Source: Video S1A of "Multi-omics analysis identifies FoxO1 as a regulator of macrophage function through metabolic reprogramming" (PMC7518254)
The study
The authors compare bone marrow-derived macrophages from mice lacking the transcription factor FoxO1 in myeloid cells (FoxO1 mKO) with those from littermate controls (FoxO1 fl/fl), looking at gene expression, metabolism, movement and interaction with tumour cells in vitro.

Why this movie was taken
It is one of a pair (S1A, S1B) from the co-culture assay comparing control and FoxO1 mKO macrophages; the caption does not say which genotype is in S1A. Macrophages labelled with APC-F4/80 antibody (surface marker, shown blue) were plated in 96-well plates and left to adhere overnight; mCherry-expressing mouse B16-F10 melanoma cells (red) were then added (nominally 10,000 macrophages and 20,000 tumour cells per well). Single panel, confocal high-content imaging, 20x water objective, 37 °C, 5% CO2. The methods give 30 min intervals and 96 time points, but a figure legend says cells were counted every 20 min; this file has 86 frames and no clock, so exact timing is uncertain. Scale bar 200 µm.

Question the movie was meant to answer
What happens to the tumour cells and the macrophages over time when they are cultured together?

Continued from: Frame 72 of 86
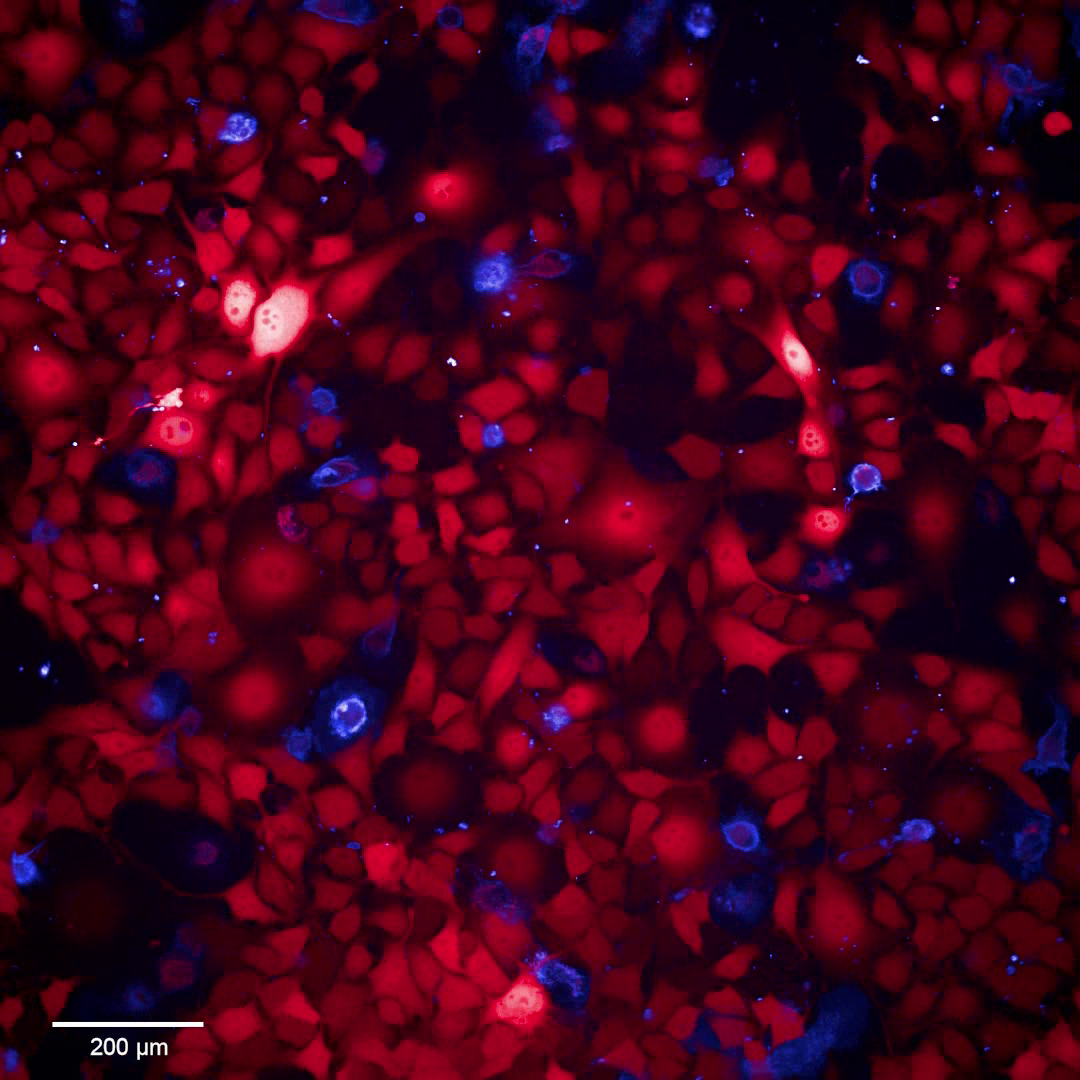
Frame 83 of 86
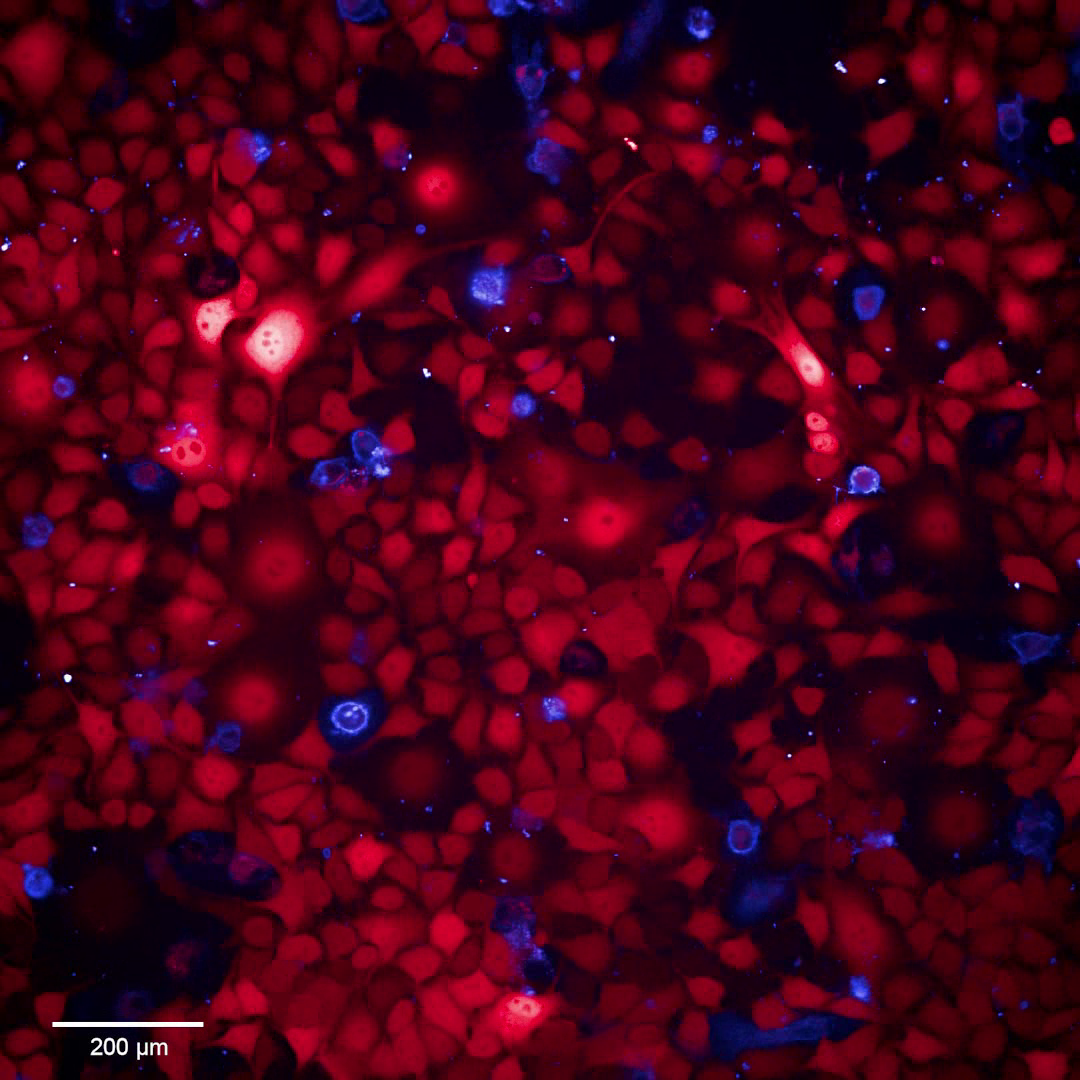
The melanoma cells are still gaining ground as a nearly continuous, cobblestone-like sheet, while the macrophages push through it and handle debris. One brightly mCherry-filled cell near the round macrophage on the right divides between frames 79 and 80, and both daughters persist. Tumour cells also nearly close the gap at the left edge.

The remains of the dead tumour cell vanish within one interval, at frame 73, just as the F4/80-positive body beside them moves away. This timing makes removal by an F4/80-positive cell plausible, though detachment is not excluded. Specks stay on the surviving neighbour.

The best candidate yet for uptake of tumour material lies below the bright cluster. An elongated macrophage presses on a rounded, mCherry-rich speckled body at frame 79; the body shrinks at frame 80 and is gone at 81. A similar speckled mCherry patch shows at the macrophage's other side at frames 82–83, inside it or slipped beneath. A small macrophage also arrives, and the F4/80-bright body there breaks into fragments between the two.

Right of centre, a weakly F4/80-labelled macrophage appears around frame 75 and rounds out a gap, which tumour cells, one dividing on its border, then narrow. Another dark, rounded space indents the smaller cell of the bright cluster, which stays intact.

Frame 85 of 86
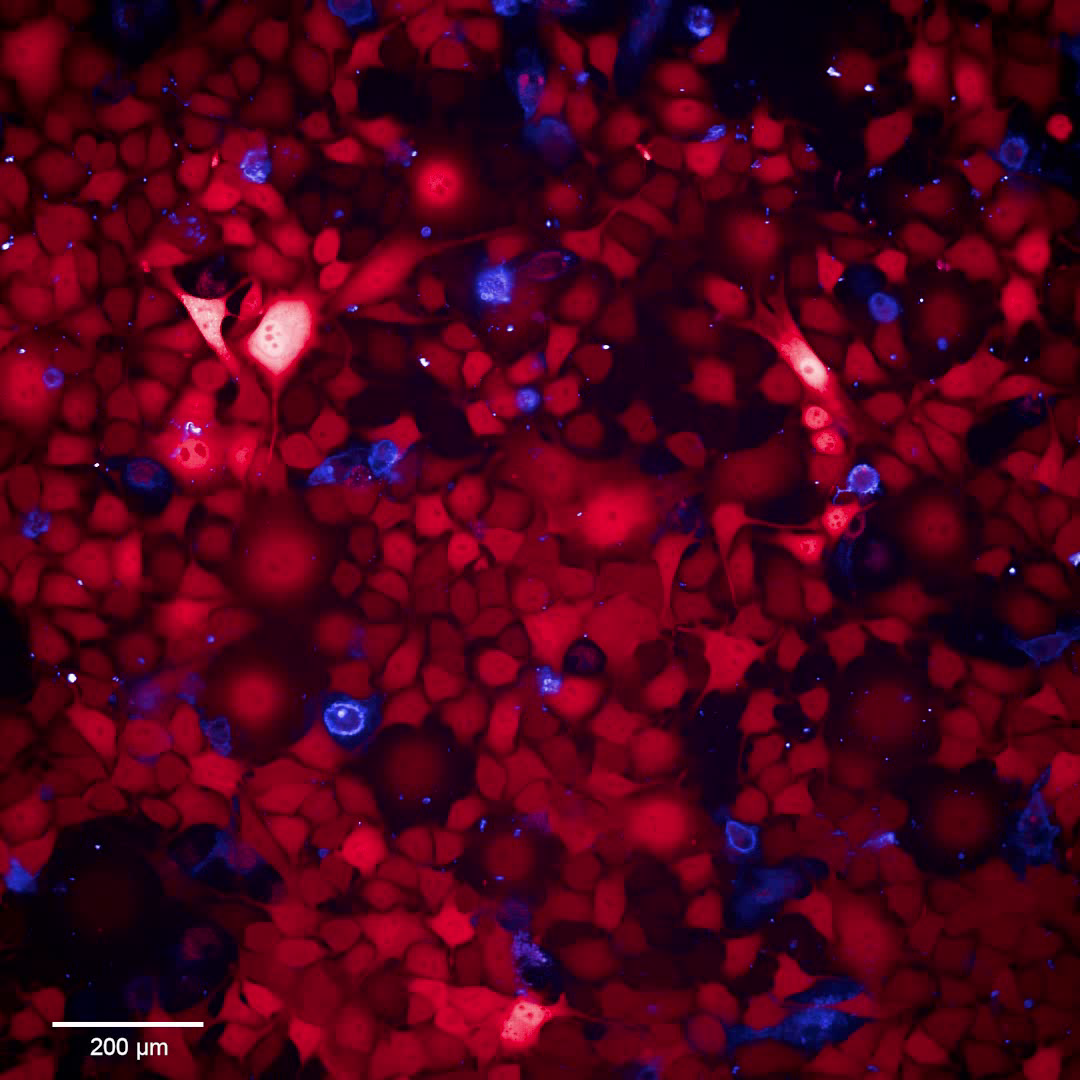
The melanoma cells are still dividing at near-confluence, and no macrophage visibly kills one. Just above the largest bright tumour cell, an mCherry-filled cell rounds by frame 84 and is a close pair by frame 85, as expected of division. The smaller cell of the bright cluster changes from compact to triangular, drawing out processes around the dark, faintly F4/80-positive space that indents it, but stays intact.

The two macrophages that met below the cluster stay side by side as the F4/80-bright fragments between them largely disappear and bright specks appear in the newcomer. This favours debris uptake, although dispersal is possible. The patch of mCherry specks persists between them in a rounded outline. The ring-bearing macrophage keeps its bright central spot.

Several dark rounded zones, including the one below that macrophage, contain a broad, blurred mCherry centre. These differ from the gaps with F4/80-positive centres. Two such centres elsewhere in the sheet can be followed back through the movie as melanoma cells that enlarged without dividing, one of them from frame 1, with nucleoli visible in places. So the rounded zones are of two kinds, some held by thin macrophages and others by giant, tall tumour cells.

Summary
Melanoma cells and macrophages share one surface, but they play for different stakes: B16-F10 cells attach, spread and divide, while macrophages patrol, change shape and probably clear debris. Times assume 20–30 min per frame. The partner movie has 145 frames, which at 20 min makes the 48 h the methods imply, so the shorter values are likelier.

In the first 2–4 h (to frame 8), most melanoma cells went from round to spindle-shaped or multipolar, and one macrophage probably took up a small F4/80-bright body. By 6–9 h (frame 19), tumour cells were clearly dividing, sometimes beside macrophages. From 8–15 h (frames 25–30), a second F4/80-bright body was probably taken up, and rounded gaps opened in the tumour layer, at least one filled by a thin macrophage. Macrophages cycled between sheets, spindles and balls, and some crawled 100–200 µm.

By 21–32 h (frame 64) the tumour cells formed a packed, cobblestone-like layer. One strongly mCherry-filled cell collapsed by 24–36 h (frame 72) beside a small F4/80-positive body, and its remains vanished one frame later. At 26–40 h (frames 79–81) a macrophage probably took up mCherry-rich debris. At 28–42 h (frame 85) the layer was nearly continuous, with macrophages scattered through it.

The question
The movie answers this partly. For tumour cells the outcome is clear: they survive, divide and approach confluence despite repeated macrophage contact (frames 1, 19, 64, 85; division beside macrophages at frames 41, 61 and 80). The area above one fixed mCherry threshold rises from about 17% to 52% by frame 84. Macrophages persist and stay motile, but the F4/80-positive area falls from about 14% to 3%. No engulfment of a live tumour cell is seen: at frames 14–19 the apparent cup closed on the macrophage itself and left its target outside. The one convincing tumour death (frames 67–73) cannot be assigned to a macrophage.

The partner movie looks alike frame for frame: mCherry area goes from 18% to about 51% by frame 86, and F4/80 area from 16% to 7%. So neither genotype visibly stops tumour growth. With one field each, possible display differences and no tumour-only well, FoxO1's role and partial growth restraint cannot be judged.

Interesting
1. Some tumour cells never divide and become giant. One central cell stays undivided from frame 1 to frame 85 while the radius of its bright core grows from about 31 to 52 µm, and others resemble it. Polyploidy through endoreplication, known in other cancers (PMC9957731), is possible, but rounding up or focus could inflate the size. I am confident that they are tumour cells, less so about ploidy. DNA staining with z-stacks would decide.

2. Macrophage F4/80 label fades while stationary F4/80-positive debris stays bright. The ring-bearing macrophage goes from a broad sheet (frames 19, 37) to a bright ring with a dim skirt (frame 64), then a compact ring with a central spot (frame 85). This argues against bleaching alone and fits internalised or lost antibody, with moderate confidence; some debris is saturated. F4/80-based counts would then miss macrophages. Fresh antibody at the endpoint and a cytosolic macrophage reporter would test it.

3. Macrophages probably take up dead material (frames 8, 25, 81) while sparing live melanoma cells they touch. The frame 81 debris is rich in mCherry, so mCherry inside a macrophage need not mean a live cell was eaten. In mice, suppressing B16F10 tumours needed CD47 disruption together with an opsonising antibody (PMC9026896), in keeping with this sparing. Confidence is low to moderate. pH-sensitive corpse labels, a death dye and CD47 blockade plus opsonising antibody would test it.

